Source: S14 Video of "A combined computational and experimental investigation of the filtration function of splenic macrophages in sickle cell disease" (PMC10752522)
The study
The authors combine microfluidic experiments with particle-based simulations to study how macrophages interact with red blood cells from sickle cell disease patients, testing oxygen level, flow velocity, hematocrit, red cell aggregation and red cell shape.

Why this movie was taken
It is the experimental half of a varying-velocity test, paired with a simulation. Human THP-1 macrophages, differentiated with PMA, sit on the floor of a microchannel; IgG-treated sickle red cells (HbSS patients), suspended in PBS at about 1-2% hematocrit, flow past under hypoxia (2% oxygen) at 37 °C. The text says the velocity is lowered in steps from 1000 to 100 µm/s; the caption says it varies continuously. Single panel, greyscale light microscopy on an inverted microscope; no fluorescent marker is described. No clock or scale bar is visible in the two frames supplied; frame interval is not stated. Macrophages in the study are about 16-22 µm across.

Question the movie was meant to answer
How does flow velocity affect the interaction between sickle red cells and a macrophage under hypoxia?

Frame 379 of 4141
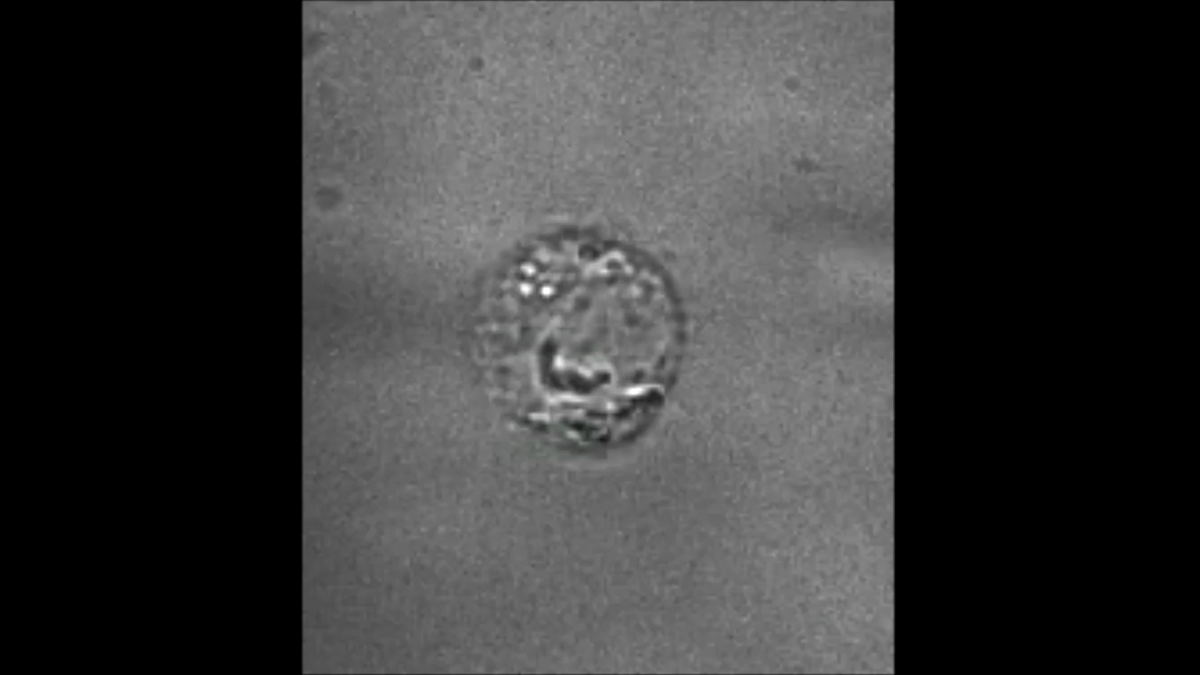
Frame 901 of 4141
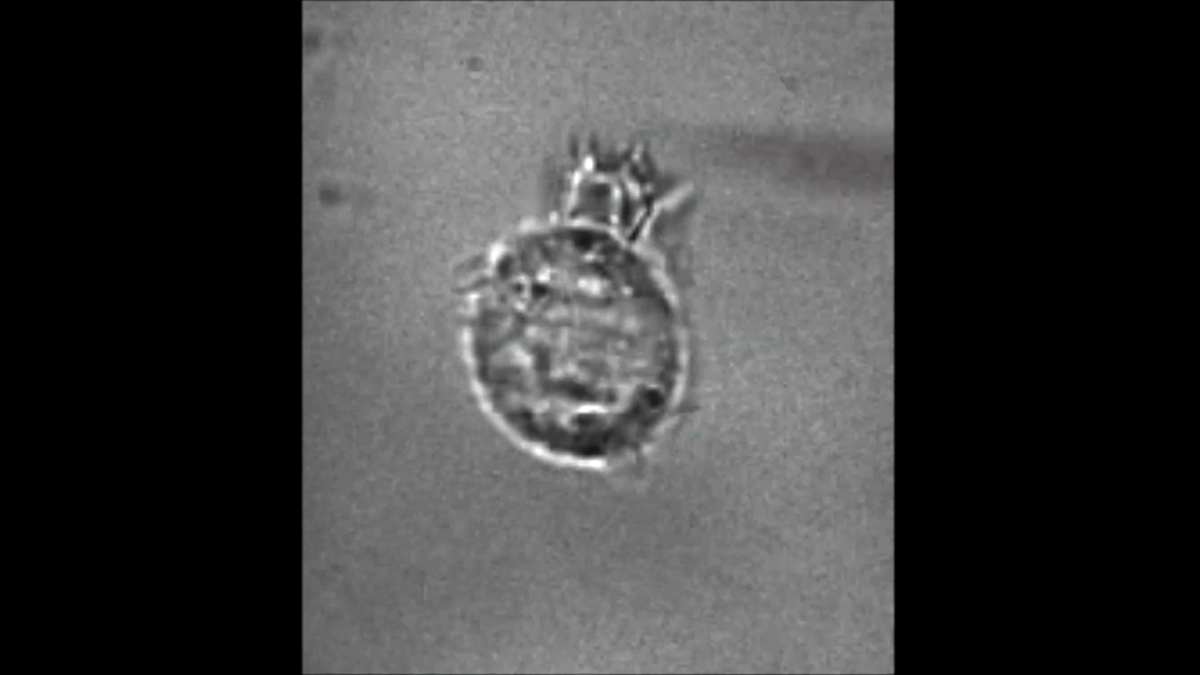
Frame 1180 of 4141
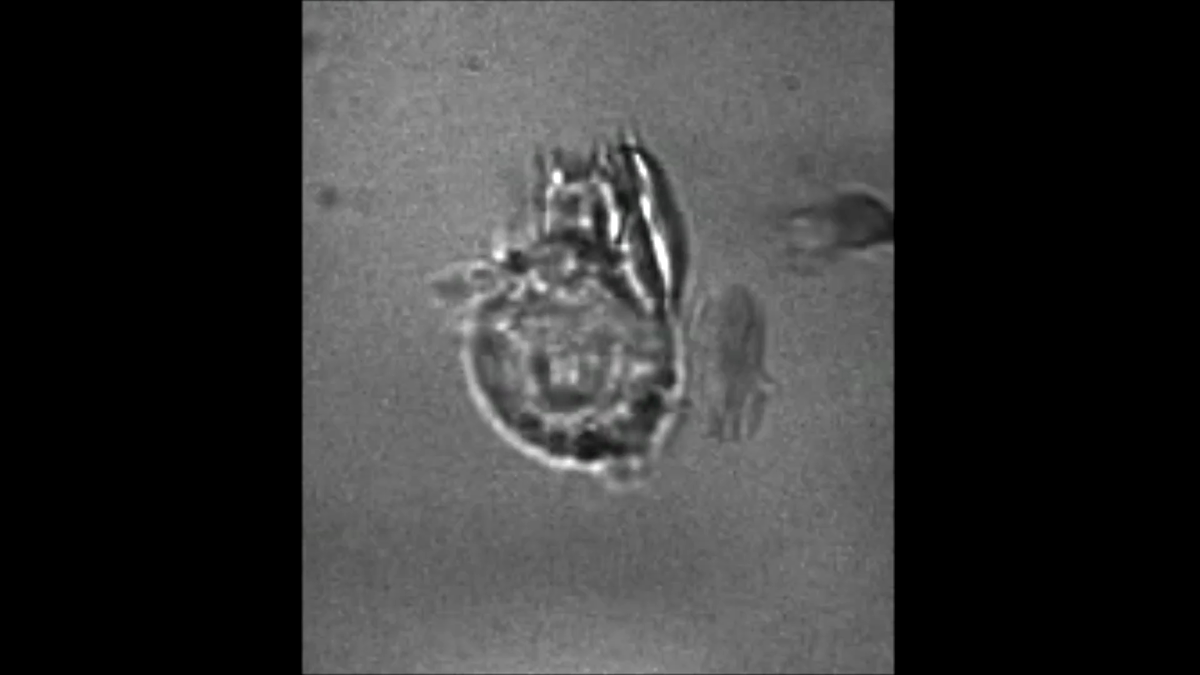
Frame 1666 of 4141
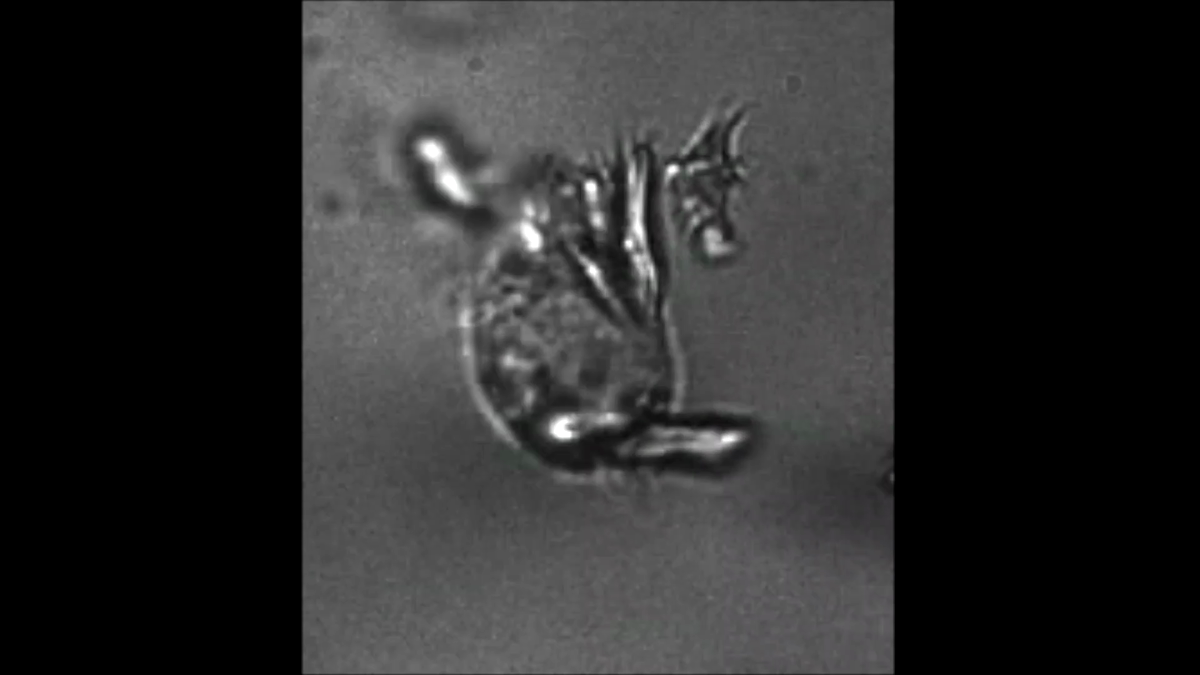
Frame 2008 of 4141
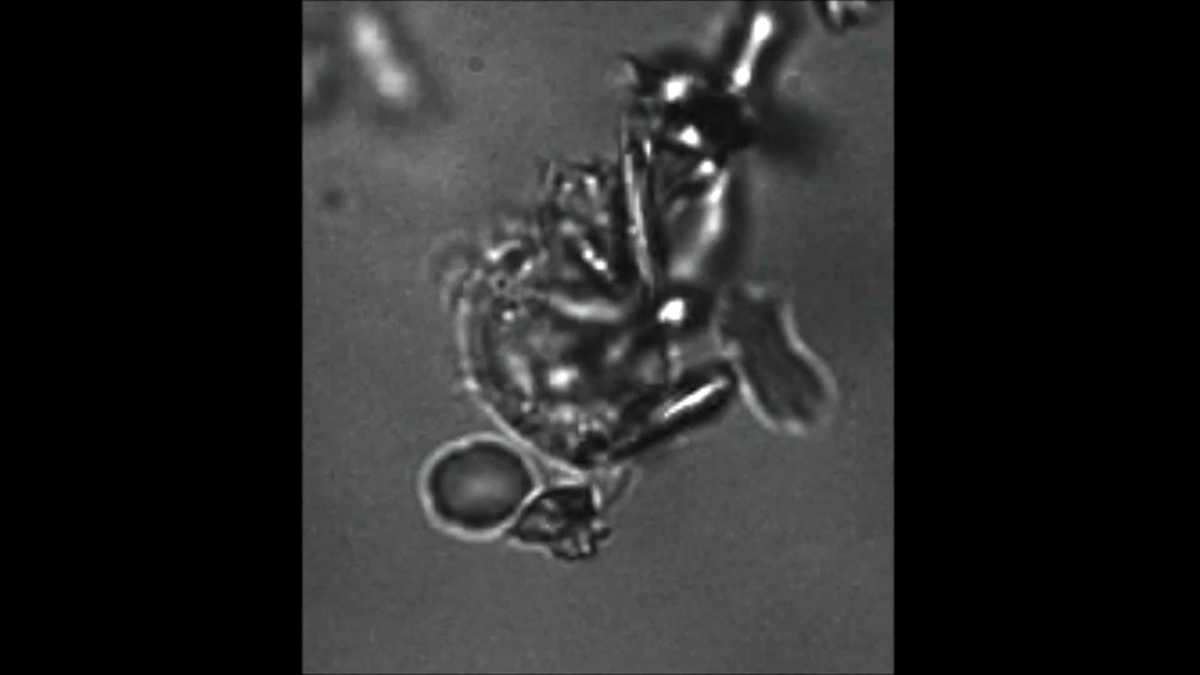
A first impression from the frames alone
A fine membrane thread and small lobe exist near the later tip-anchor site before the third cell is caught. The macrophage already has a thin thread on this rim at 901-1183 and a small lobe just below it. At 1183 the unattached elongated cell lies beside the thread. By 1302 it is anchored by one tip between the two former protrusions, from a short cone of membrane, and the lobe is no longer distinct. The frames show this order and rough co-location; the anchor is near the thread's base, not exactly on it. Filopodia are known to present Fc receptors and to pull on particles. The inference is that a pre-existing protrusion made the first contact and was drawn in, so capture may be an active reach by the macrophage. A rigid-contact adhesion model would not include this.

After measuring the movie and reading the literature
Red cell docks where macrophage thread had been
One drifting sickled red blood cell stopped against a macrophage along a stretch of edge that carried a fine, shrinking thread, but the exact contact point cannot be resolved and most other contacts checked had no thread, so the movie does not show that the thread caught it.

The movie cannot show that the thread caught the cell. The test for a link between them did not establish one, and of six contacts examined closely only this one was at a thread.

What is seen is modest. From about frame 650 to 1180 the macrophage carries a fine, moving thread on its right rim, well above what smooth rim gives, and a small lobe below it. Cells travel from right to left, so this rim faces the flow. An elongated red cell drifts in at 1170 and 1177 and is stationary by 1184, so it is already held or stalled when the first reader calls it unattached. It lies side-on along the rim, then turns: between 1212 and 1268 its axis goes from about 99° to 45° and its near end moves roughly 3-4 µm towards the rim (the mask edge makes this approximate). The anchor between thread and lobe is thus a later position, not the place of first contact.

Whether the thread mattered is untested. For it: the arrested cell overlaps the thread's base, and brightness in the gap changes mainly at the thread's row. Against it: that change forms no peak, and may only be the dark thread disappearing. The cell's near end is at 29-31°, the thread at 21-28°. A cell lying over about 60° of a 180° flow-facing rim would overlap any one site about one time in three. The thread had shortened before the cell came, though it had done so and regrown earlier. The lobe faded with the cell tip still distant, so contact did not draw it in.

In this movie the first capture is on smooth rim and the second beside the first red cell. In S7 one contact is on rim and one on a rounded lobe; in S9 one is beside a held cell. S7 threads shorten with no capture in frames viewed. S5 cannot test this and S11 was only surveyed.

Fig 7A, now opened under the file name g006, prints stills of this macrophage: the bump at 500 µm/s and the end-on cell at 250 µm/s, without comment on protrusions. Filopodia that secure targets are known; the nearest paper opened is PMC6032007.

I favour ordinary adhesion with incidental overlap (0.65); first contact by thread or stub, 0.35; active pulling, 0.1. A membrane label and a count of many captures would decide.

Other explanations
(1) Ordinary adhesion to rim, thread incidental: 0.65 (favoured). For: captures on smooth rim (862) and beside other cells; chance overlap about one in three. Against: local brightness change at the thread row.
(2) Thread or stub gave first contact without pulling: 0.25. For: position. Against: contact point unresolved, 1 of 6.
(3) Active pull: 0.1. For: near end moves toward the rim while the cell turns. Against: thread already short before contact; flow torque not excluded.
Within (1), the apparent bridge may be new membrane pulled by the cell, as a cone appears at the first capture after contact, or a diffraction fringe; a check does not separate them.
Collision as cause of turning: most turning precedes the cell that reaches the free end at 1282, so that collision is not the cause; earlier passing cells and flow are not excluded.
Thread as a retraction fibre rather than a filopodium: open.

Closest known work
Nearest opened: PMC6032007. Filopodia-like extensions retract after touching beads and secure them; same in protrusion before securing, different in labelled actin, transfected RBL-2H3 cells, beads, no flow.
PMC3791455 (opened): macrophage filopodia hold surface-bound bacteria, then a lamellipodium lifts them; uptake did not depend on flow direction.
PMC9963977 (passages): same group, THP-1 macrophages and sickle cells under flow; attachment by the red cell's own spicules, and a semi-conical synapse. No pre-existing macrophage thread in the passages returned.
PMC1913848 (Kress 2007): not available, known only as cited in PMC3791455.
Left as new: only one unlabelled instance of a flowing sickle cell arrested over a thread-bearing stretch of macrophage rim.

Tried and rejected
Discrete bright bridge: not established by the gap profile, so withdrawn as evidence of a link. Straight continuation of the thread track into the contact: withdrawn, the measure sees the cell's whole edge. Thread as dust or static line: rejected. Lobe consumed by contact: rejected, it fades with the tip distant. Gross refocus: not seen. Shortening as a special event: weakened, a similar shortening at 995-1064 reversed. Per-frame thread length: too noisy. First segmentation failed on black borders. Thread needed for capture: rejected.

